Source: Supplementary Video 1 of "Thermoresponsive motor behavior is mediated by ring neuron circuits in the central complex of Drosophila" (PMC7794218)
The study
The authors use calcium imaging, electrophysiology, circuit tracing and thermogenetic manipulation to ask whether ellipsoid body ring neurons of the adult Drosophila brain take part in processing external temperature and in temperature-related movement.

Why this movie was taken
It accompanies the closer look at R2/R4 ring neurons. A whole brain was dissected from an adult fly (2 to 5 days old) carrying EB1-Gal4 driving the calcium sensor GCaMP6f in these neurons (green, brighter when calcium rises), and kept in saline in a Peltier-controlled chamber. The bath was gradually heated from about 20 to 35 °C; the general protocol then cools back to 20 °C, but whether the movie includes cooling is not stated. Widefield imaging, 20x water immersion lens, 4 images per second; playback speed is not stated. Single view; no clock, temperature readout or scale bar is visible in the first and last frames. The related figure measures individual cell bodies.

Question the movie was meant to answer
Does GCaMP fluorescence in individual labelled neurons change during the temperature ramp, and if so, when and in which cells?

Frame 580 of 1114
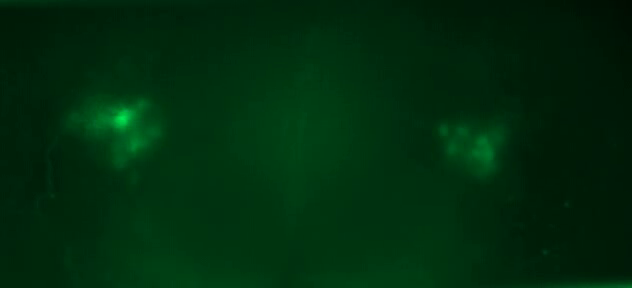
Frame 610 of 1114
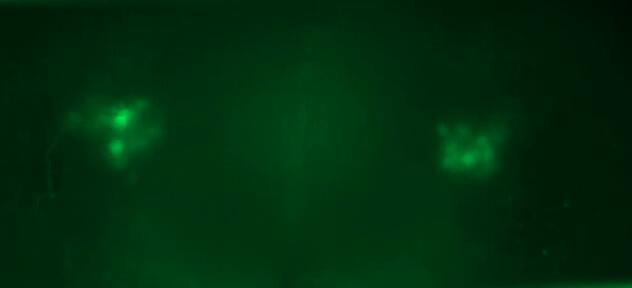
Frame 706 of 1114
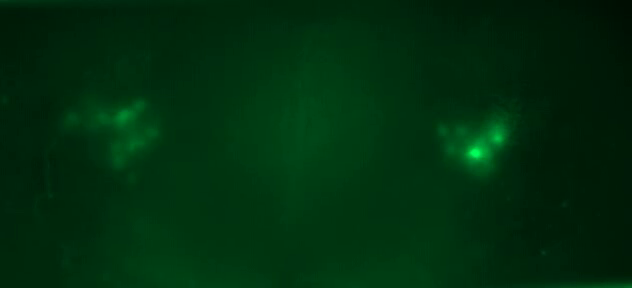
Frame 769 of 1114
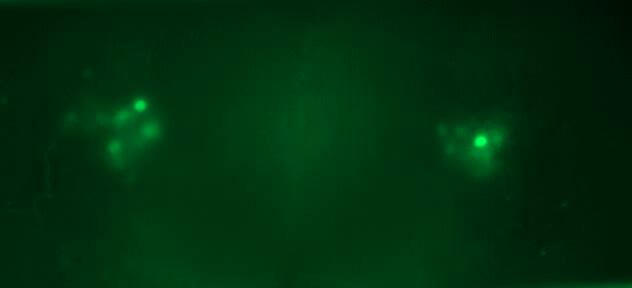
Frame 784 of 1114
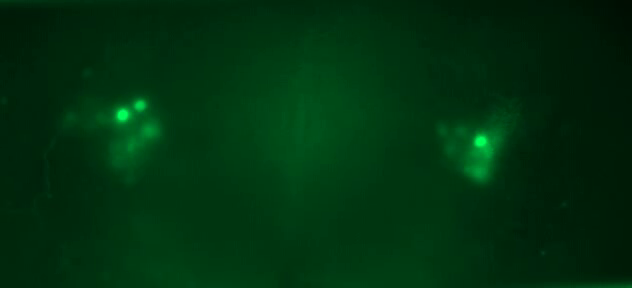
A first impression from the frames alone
Quiet somata sink below their lull level while others fire, and some partly recover. The small medial somata of the patch-side cluster are clearly visible in the lull (frames 382-490), much dimmer around frames 706-784, and easier to see again at frames 1082-1114. The patch-free cluster also loses baseline signal around frames 706-769 (seen by eye on contact sheets). Bleaching alone cannot recover, and a lamp change fits poorly because the midline haze brightens over the same period. Two readings matter biologically. Active GABAergic neighbours may hyperpolarise silent cells and lower their resting calcium. Alternatively, warming may reversibly dim GCaMP, making quiet cells an internal thermometer that reports the hottest period and later cooling (inference). Inhibition was previously judged only by whether bright cells switched off, which would miss this.

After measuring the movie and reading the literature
Quiet cells fade slightly; only one brightens again
In one warmed fly brain, most measured nerve cells that were silent while neighbours flashed had already begun to fade slowly, only one of six clearly dimmed more than that fade predicts, and a different one brightened again at the end.

The tests that would settle the cause, picrotoxin, calcium-insensitive GFP, a temperature trace and a repeat, cannot be run here. What follows concerns six somata in one movie.

The first reader saw quiet cell bodies sink while others fired and partly recover. Above local background, two of six (A, C) fall by 20% or more from the lull to frames 765-790; the rest change by about a tenth or less. Raw brightness barely sinks, because the surroundings brighten. Recovery is clear in one of six, C, which ends above its lull level. None of the three medial somata is a true never-burster: all fire at some point, C just before its low.

Timing separates most of this from the neighbours' firing. Four of six somata were already declining in the lull, and extending that trend accounts for B in three of four later windows and L1 in all four. Debris specks lose contrast too, pointing to bleaching, focus or background, although their course differs, Lm does not fade, and the trend overshoots by the movie's end.

Stray light is a smaller part than I first thought. It measurably lowers the fit in 11 of 12 patch-side cell-windows, but predicts the observed value within one unit in only 4; six are more than two units dimmer.

Cell A is the remnant. It lies below its trend and the halo prediction in every window, and is negative at all five nearby onsets. Against inhibition, only two onsets exceed noise, the onset with the largest neighbour rise gives its smallest change, B rises at three onsets, and A does not rebound at the one usable offset. L1 dips and returns beside a blurred active patch, which halo does not explain, though adjacent blur might. So inhibition is open for A, perhaps L1, and unsupported for quiet somata as a class.

The thermometer reading needs one curve shared by all cells and a cooling phase. The cells disagree, and the supplement describes heating from 24 to 38 C without cooling. In fly clock neurons GFP did not change with temperature, in another preparation.

The source paper already plots a larger sink: one soma and the ring fall to about 0.3 of baseline around the spike and climb on cooling (Fig. 3A), while its twelve other plotted somata stay near baseline (Fig. 3B). It also proposes reciprocal inhibition. What is left is one unexplained cell, so I score this low.

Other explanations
Inhibition by active neighbours (about 15%, for A and perhaps L1 only). FOR: A is negative at 5 of 5 onsets and below halo prediction in 4 of 4 windows by 3.1 to 5.9 units; the 600-613 step survives keyframe-only analysis (30.7 -> 26.7) and other fit models. L1 dips and returns with an adjacent blurred patch. The paper supports GABAergic inhibition within this population. AGAINST: only 2 of 5 onsets exceed noise in A; the 684 onset has the largest neighbour rise (+34) and the smallest A change (-0.9); B rises at 3 of 5; Lm does not dip; A does not rebound at the one usable offset (730: +0.3), nor after the first bout ends by 382. Blur from the adjacent patch could produce L1's dip.

Reversible thermal dimming of GCaMP, a thermometer (about 10% as main cause). FOR: Fig. 3A shows baseline sinking on warming and rising on cooling. AGAINST: one smooth curve shared by all cells is required and is not seen; recovery is 1 of 6; the legend describes a 24 to 38 C ramp and mentions no cooling; Fig. 3B somata stay near 1; GFP did not change with temperature in PMC10987497, in another preparation.

Focus change alone (about 10%). FOR: specks fade, the sample drifts about 5-10 px. AGAINST: opposite late courses of A and C. Widths are too noisy to exclude it.

Compression (under 5%): heavy (about 55% unchanged pixels), but keyframes show the same declines.

Lamp change alone: unlikely, as haze rises while the bottom edge falls.

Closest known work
PMC7794218 (opened; source, nearest): same neurons and heating. Fig. 3A already plots a baseline sink with partial return on cooling, and the text proposes reciprocal inhibition. Left as new: only the separate measurement of silent somata here, with one unexplained cell.
PMC10987497 (opened): fly clock neurons during heating and cooling, in vivo two-photon. GFP in DN1a cells showed no temperature change; activating DN1a lowered calcium in LNds, so inhibition read as reduced calcium is a known kind. Different cells and preparation.
PMC5942359 and PMC11609584 (opened, keyword passages): thermometry and heating methods; nothing on this case.
No paper on silent ring-neuron baselines during neighbours' bursts appeared in seven searches.

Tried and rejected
My first draft called this mainly glare and said glare explains B, C and L1's dip; the counted halo test (4 of 12 within 1 unit) and the left-cluster test rejected that. Free tracking failed for L2, which jumped to a brighter neighbour, so fixed drift-corrected positions were used. Planar and quadratic backgrounds, several widths and difference-of-Gaussians agree on A and C. Inverting gamma 0.45 or 0.6 leaves A's fall at about 20%. No exact duplicate stored frames. Positive control: an added 5-unit dimming is recovered. Onset 684 and 232 for C and offset 845 for A are contaminated by own bursts. Halo under a soma is interpolated, hence approximate. Only every second frame was available.

